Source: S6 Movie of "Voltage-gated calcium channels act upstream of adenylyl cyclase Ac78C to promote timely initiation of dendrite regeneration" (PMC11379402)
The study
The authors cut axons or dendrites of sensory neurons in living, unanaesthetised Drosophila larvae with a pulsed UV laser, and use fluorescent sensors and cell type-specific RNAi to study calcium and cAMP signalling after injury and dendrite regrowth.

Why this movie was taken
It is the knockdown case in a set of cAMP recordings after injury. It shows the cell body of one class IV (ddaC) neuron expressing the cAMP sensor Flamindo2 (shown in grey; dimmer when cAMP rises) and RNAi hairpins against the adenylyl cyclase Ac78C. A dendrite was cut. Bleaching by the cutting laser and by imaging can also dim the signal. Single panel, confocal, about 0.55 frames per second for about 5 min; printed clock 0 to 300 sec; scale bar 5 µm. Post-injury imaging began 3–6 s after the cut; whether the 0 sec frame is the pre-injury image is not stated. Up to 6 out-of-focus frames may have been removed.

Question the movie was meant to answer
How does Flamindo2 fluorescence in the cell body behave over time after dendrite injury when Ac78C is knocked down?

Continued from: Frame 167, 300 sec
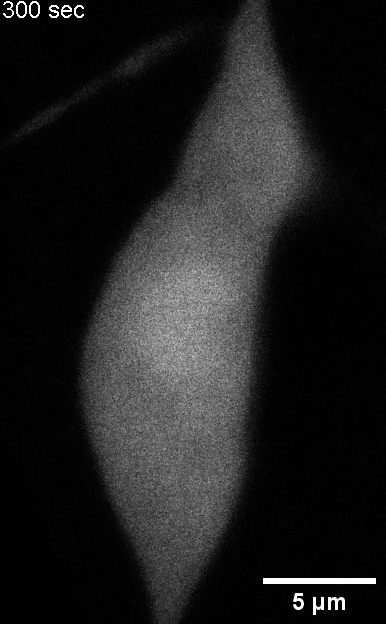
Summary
This class IV ddaC neuron must inform its soma when a dendrite is lost. Adenylyl cyclases could help by making cAMP, which phosphodiesterases remove and which acts largely through PKA. Flamindo2 dims when it binds cAMP, so a rise should darken the soma. Here Ac78C is knocked down.

Over the first step the cytoplasm brightens by about 5%. The sensor then dims slowly to a shallow minimum at about 50–65 sec. The probable nucleus falls about 15% below its first level; the cytoplasm falls about 8% from its early peak, only about 3% below the first frame. From there Flamindo2 stays nearly level and regains about 4–6% in most of the soma by 200 sec, with no marked step or front spreading from either tapering end. Brief dips of 2–3%, near 121 and 251 sec for example, recover within a few samples and fit larval movement. Early on, the presumed nucleolus and shoulder branch blur while the neurite sharpens; later the tapering ends broaden slightly. A focus drift therefore contributes throughout. The soma keeps its smooth outline without obvious blebbing or gross swelling. The simplest reading is that cAMP synthesis and breakdown stay near balance, or that any rise stays small.

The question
After dendrite injury with Ac78C knocked down, somatic Flamindo2 falls slightly over the first minute, mostly within 28 sec, then stays nearly flat with a slight recovery to five minutes. The 1, 28 and 63 sec frames show the early loss; 63, 133, 220 and 300 sec show the plateau. In the study's companion recordings without the stated knockdown, the soma dims by about 45% within 45 sec after a dendrite cut and by 60–70% within two minutes after an axon cut; both then recover, although the dendrite-cut cell also changes focus. Those recordings show that the sensor can report injury cAMP in ddaC neurons, and that the early response here is far smaller. The movie answers clearly that this cell has no large dimming. It answers only partly for cAMP: focus, bleaching and a small cAMP rise cannot be separated, and it is unclear whether 0 sec precedes the cut. The comparison supports a need for Ac78C, but one cell per condition gives no measure of variation, and off-target effects of the hairpin are not tested.

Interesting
1. The probable nucleus stays brighter than the cytoplasm throughout, by about 1.7 times at first and 1.5 times later. The sensor may accumulate there, the cell may be thicker there, or nuclear cAMP may be lower. I am fairly sure of the pattern but not its cause. A cAMP-insensitive Flamindo2 mutant and a nuclear marker would separate these.

2. The early loss is greatest in the probable nucleus and then partly reverses. In the companion recordings the cytoplasm dims at least about as much as the nucleus, so the nuclear bias here points to a focus shift. A fall within about a minute followed by a rise does resemble a very small version of their time course, however, and bleaching alone cannot reverse. Confidence in a residual cAMP rise is low. Fast z-stacks with a co-expressed reference fluorophore, plus uncut knockdown neurons, would test it.

3. The neurite beside the soma stays continuous to 300 sec without obvious beading or fragmenting, and its signal more than doubles from the first frame. Much of that gain comes as it sharpens, so it tracks focus and is a poor intensity reference. It may be an uninjured process of this or another sensor-expressing neuron; its identity is a guess. Tracing it in a wider stack that includes the cut site would settle this.

